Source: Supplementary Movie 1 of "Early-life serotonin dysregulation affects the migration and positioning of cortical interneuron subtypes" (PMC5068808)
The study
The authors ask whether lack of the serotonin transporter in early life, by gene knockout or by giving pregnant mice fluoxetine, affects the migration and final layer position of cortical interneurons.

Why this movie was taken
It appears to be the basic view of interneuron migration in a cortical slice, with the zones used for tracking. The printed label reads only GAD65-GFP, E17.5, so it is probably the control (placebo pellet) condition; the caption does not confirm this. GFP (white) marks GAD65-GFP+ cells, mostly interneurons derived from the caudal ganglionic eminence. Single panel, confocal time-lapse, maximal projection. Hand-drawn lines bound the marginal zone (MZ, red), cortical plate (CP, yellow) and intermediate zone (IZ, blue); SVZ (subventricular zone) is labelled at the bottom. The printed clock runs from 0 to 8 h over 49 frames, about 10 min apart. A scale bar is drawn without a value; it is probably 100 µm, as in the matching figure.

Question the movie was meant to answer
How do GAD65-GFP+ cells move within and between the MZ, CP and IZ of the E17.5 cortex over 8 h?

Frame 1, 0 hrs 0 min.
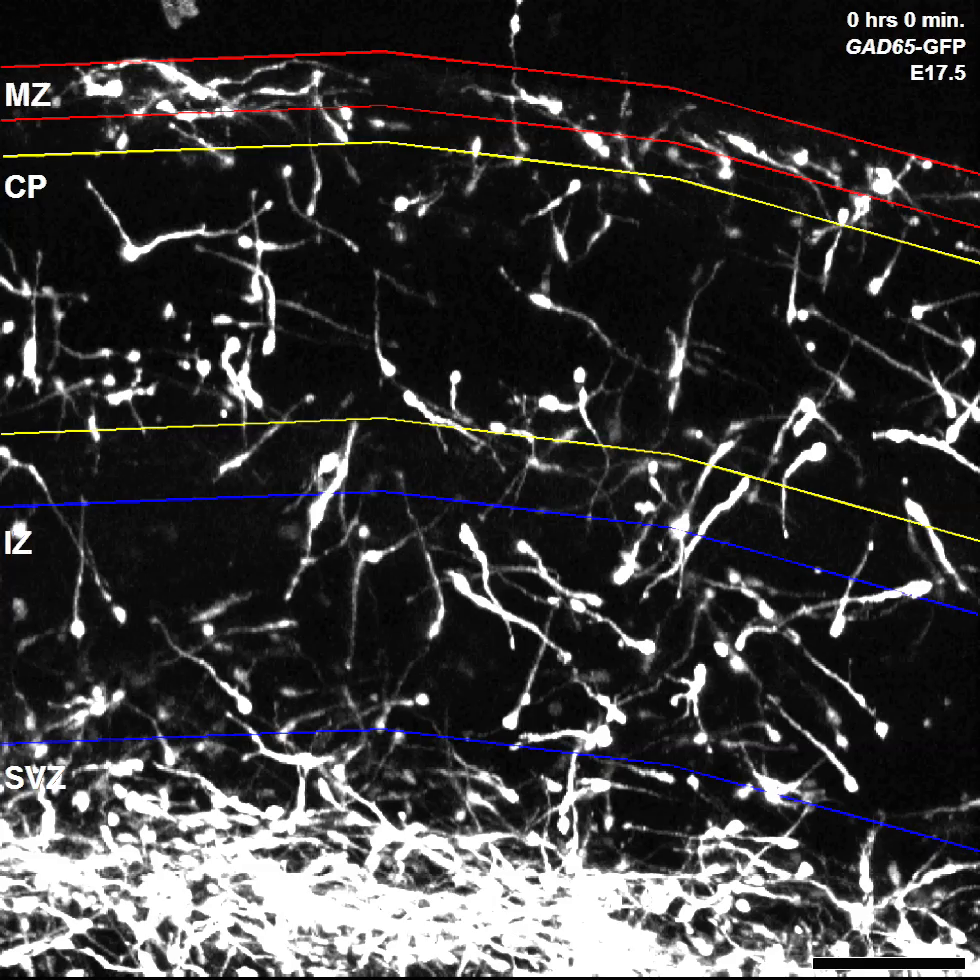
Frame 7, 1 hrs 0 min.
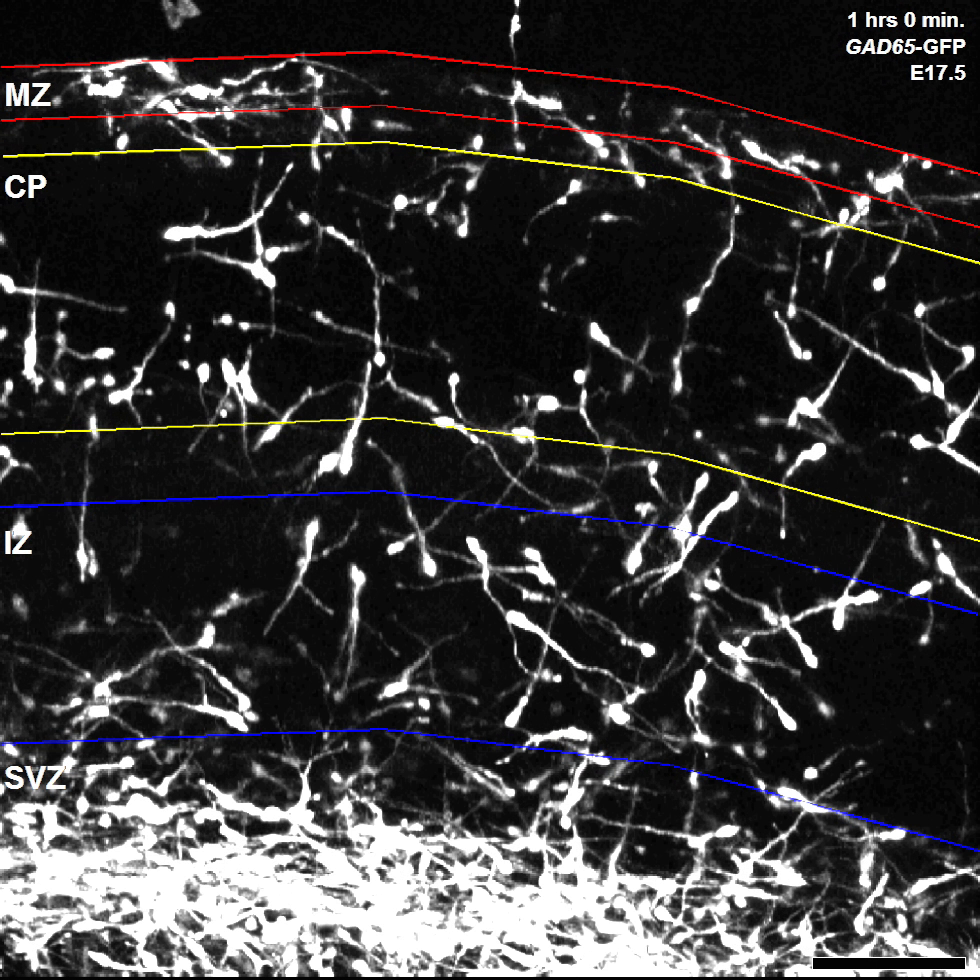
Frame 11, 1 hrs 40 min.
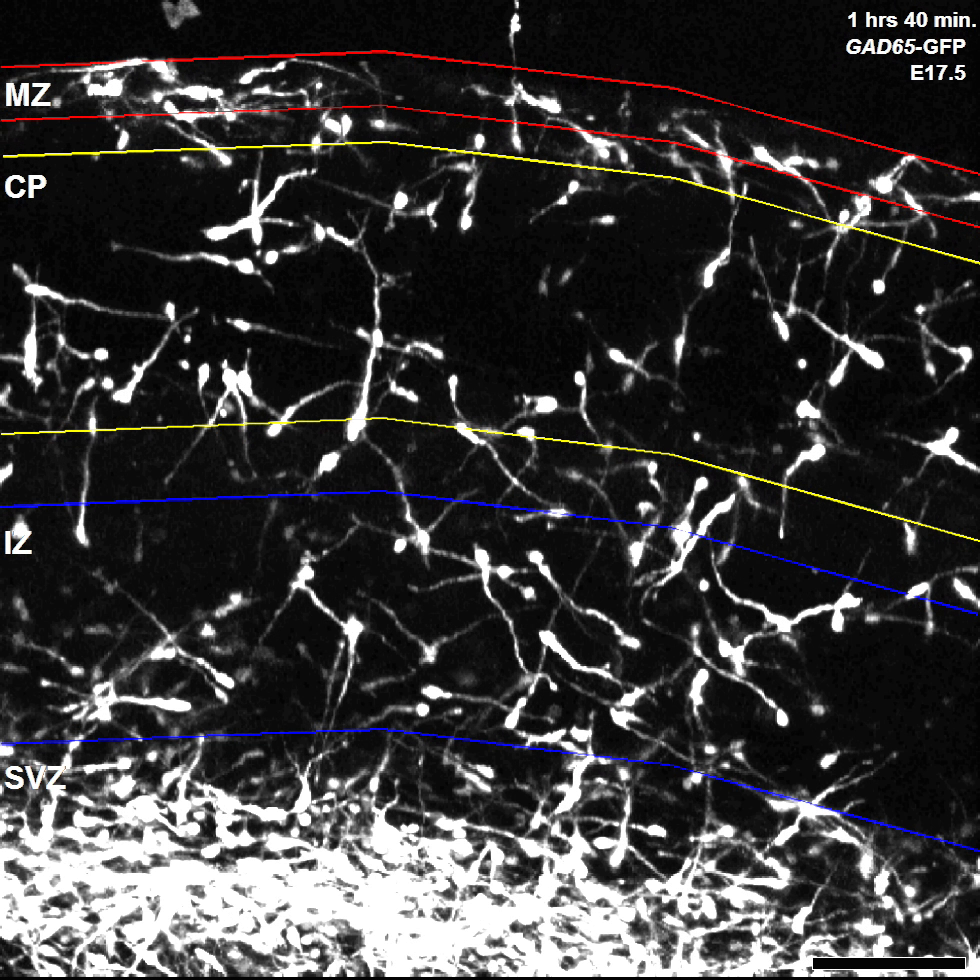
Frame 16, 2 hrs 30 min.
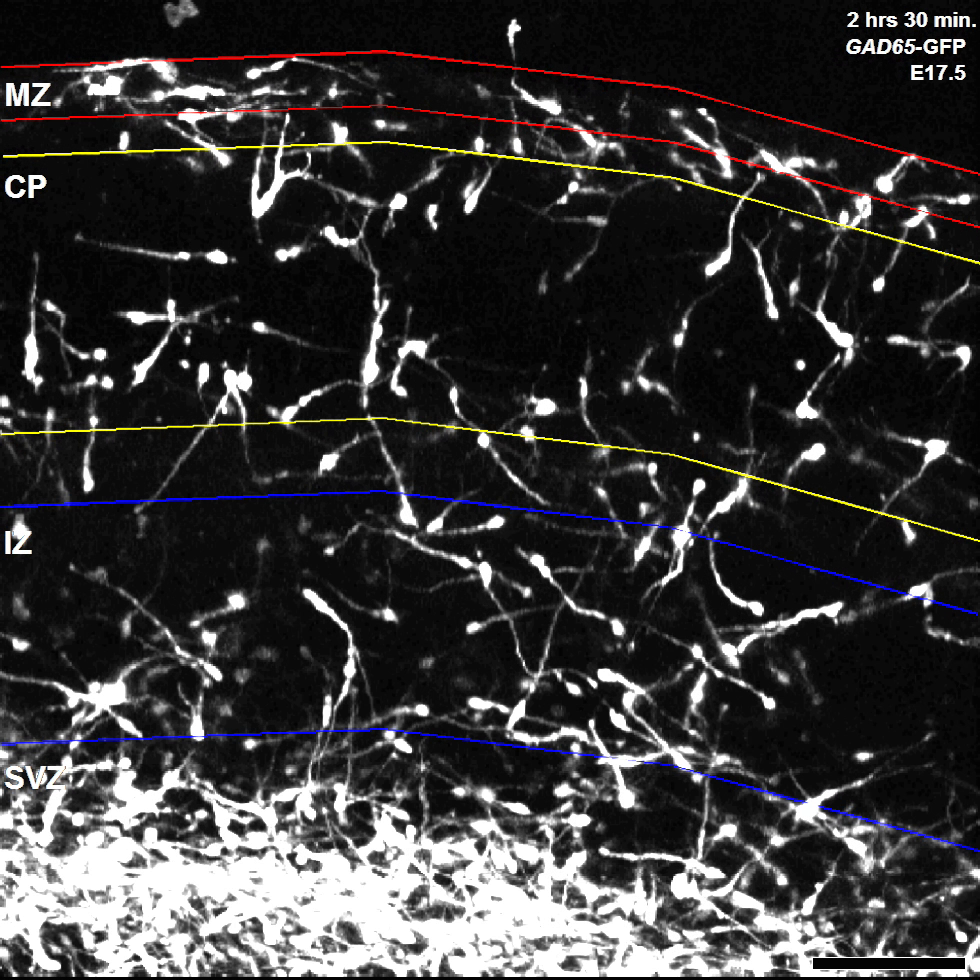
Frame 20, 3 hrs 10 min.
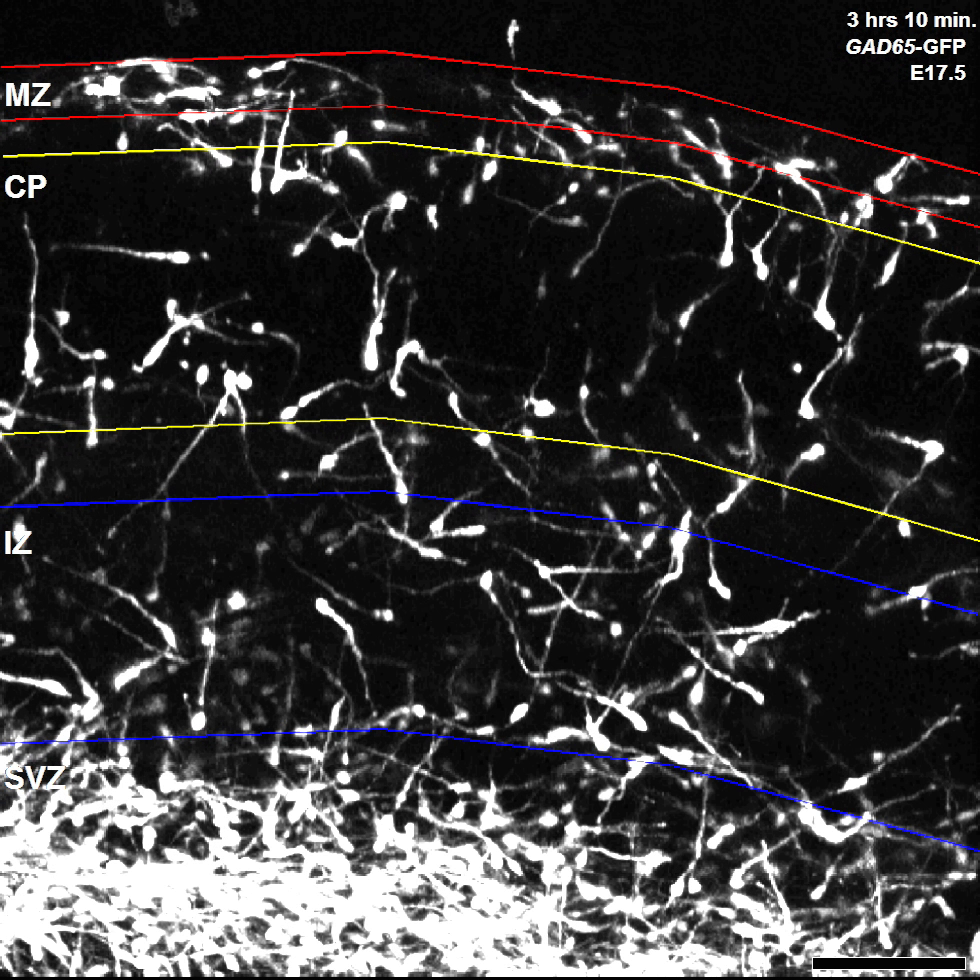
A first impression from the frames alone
The population seems to become more radially aligned over the 8 h. Seen: at 0 h, CP and IZ interneurons point in mixed directions, with many oblique or tangential leading processes. From about 5 h 20 min, and strongest at 6-7 h 20 min, the CP holds a comb of nearly parallel radial cells and the IZ also looks steeper. The notes follow individual turns but do not describe a shift in the whole population. Established: interneurons change from tangential to radial travel when they leave a stream. Inference: many cells may make this switch in the same hours, because of a maturing signal, accumulated late entrants, or conditions in the cultured slice. Orientation was judged by eye, and a slow focus change could bring a more radial plane into view.

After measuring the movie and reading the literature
Migrating interneurons line up radially over eight hours
In one cultured slice of embryonic mouse cortex, migrating inhibitory neurons pointed in mixed directions at first and more often towards the brain surface 5-7 hours later; some turned and others arrived already upright, and nothing shows that they changed together.

What could not be tested comes first. No z-stacks and no second movie known to be control were available, so depth change and replication in controls remain open. Separating cells that turned from cells that arrived needs 3D single-cell tracks.

Interneurons reach the cortex in tangential streams and then turn radially to enter the cortical plate (established). The first reader thought that the whole population in this E17.5 slice became more radial over 8 h.

The shift is real in this one slice. Radial order in the CP rose from 0.14 to 0.49 at 6.2 h, then fell to 0.31; in the IZ it went from 0.00 to 0.28. Block-bootstrap intervals exclude zero for the CP at about 6 h (+0.37 [0.18, 0.57]) and for the IZ late on; the CP change is no longer clear at the end (+0.18 [-0.01, 0.37]). It holds at four thresholds and is largest in bright cells; the right CP strip later reversed. With 25 random sticks, a difference as large as the CP rise has P about 0.05, so chance is a serious rival.

How it comes about is mixed. By eye, of 9 upright CP cells at frames 37-39, 2 seem to have turned, 3 entered already upright, 1 was always upright, 1 was a fixed soma with a new process and 2 were untraced. Of 6 upright IZ cells, about 5 advanced with an upright process and 1 kept an upright branch over a slanted one. Automatic linking disagrees with itself: one version gave turning a small part in the IZ, the closed version gave turning plus growth the largest part in both zones. I therefore do not rank turning against turnover.

A depth change is possible: a process outside the pia fades and SVZ saturation falls, and some fixed spots fade. Three fixed CP spots stay bright throughout, and sharpness is steady.

The effect repeats in 1 of 2 independent movies and only in the CP. Movie 3's IZ is flat; Movie 4, matching the SERT-ko panel, does not rise. Movie 2 is the same slice. A shared timing signal is not supported.

The source paper's passages read report speed and zone switching; Fig. 1b draws this slice's tracks with no time axis. Nearest is the same group's earlier slice study (PMC4263148). What is left as new is only an hour-scale time course in one slice. The next test is angle distributions in all four control slices, with z-stacks, individual tracks and staggered start times after slicing.

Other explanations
1. Chance fluctuation of a few dozen cells as the main cause (about 18%). For: P about 0.05 for random sticks; CP partly reverts; 1 of 2 independent movies is flat; right strip reverses. Against: both zones rise; block-bootstrap intervals exclude zero at frame 37-39.
2. Focus or depth change, or slice flattening (about 14%). The test needs z-stacks and could not be run. For: a GFP+ process outside the pia fades from saturated (99th percentile 255) to 31, SVZ saturation falls from 0.42 to 0.31, in-plane drift 2.6-3.5 px; several fixed spots fade, for example at (28,367), (818,449) and (694,692). Against: 3 other fixed CP spots at (202,373), (223,405), (542,407) stay bright for 8 h; sharpness is steady; the brightest structures show the largest effect; single turns are visible.
3. A shared maturing or culture signal turning many cells together (about 8%). For: CP and IZ changes overlap in time; Movie 3 CP rises; the closed accounting favours linked structures. Against: zones start at different times (CP 2-3 h, lower IZ 3-5 h, upper IZ after 5 h); only 2 of 9 upright CP cells seem to have turned; Movie 3 IZ and Movie 4 do not rise.
4. Line overlay, repeated frames, bleaching: rejected (lines masked; frame differences steady; threshold independent).

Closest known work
PMC4263148 (opened by keyword), nearest: same preparation (GAD65-GFP, E17.5 slices, 10-12 h); describes tangential migration followed by radial CP invasion and tracks zone entry; no population angle over hours in the passages read.
PMC5167520 (opened by keyword): measures the fraction of radially oriented (within 25°) interneurons and the tangential-to-radial switch; fixed tissue, MGE cells, compared by genotype.
PMC1950908 (opened by keyword): live imaging, and leading-process orientation measured in immunolabelled E16 cortex (calretinin+ cells more often radial); no change within a recording in passages read.
PMC11412908 (opened by keyword): control MGE cells in slices reorient from the deep stream to radial CP paths.
Left as new: only the hour-scale time course of population angle, in one slice.

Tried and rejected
A single pia-ward wave through all zones: no continuous front in the depth-time map and CP rises before IZ. My earlier claim that the IZ change is mainly replacement and the CP change mainly turning: withdrawn, because a closed accounting disagreed for the IZ and the by-eye count did not favour turning in the CP. Faint deeper cells as the cause: effect grows with brightness threshold. In-plane drift: too small. First attempt on the other movies found no yellow lines, so zones were set by hand. Three searches found no paper on a coordinated population turn.

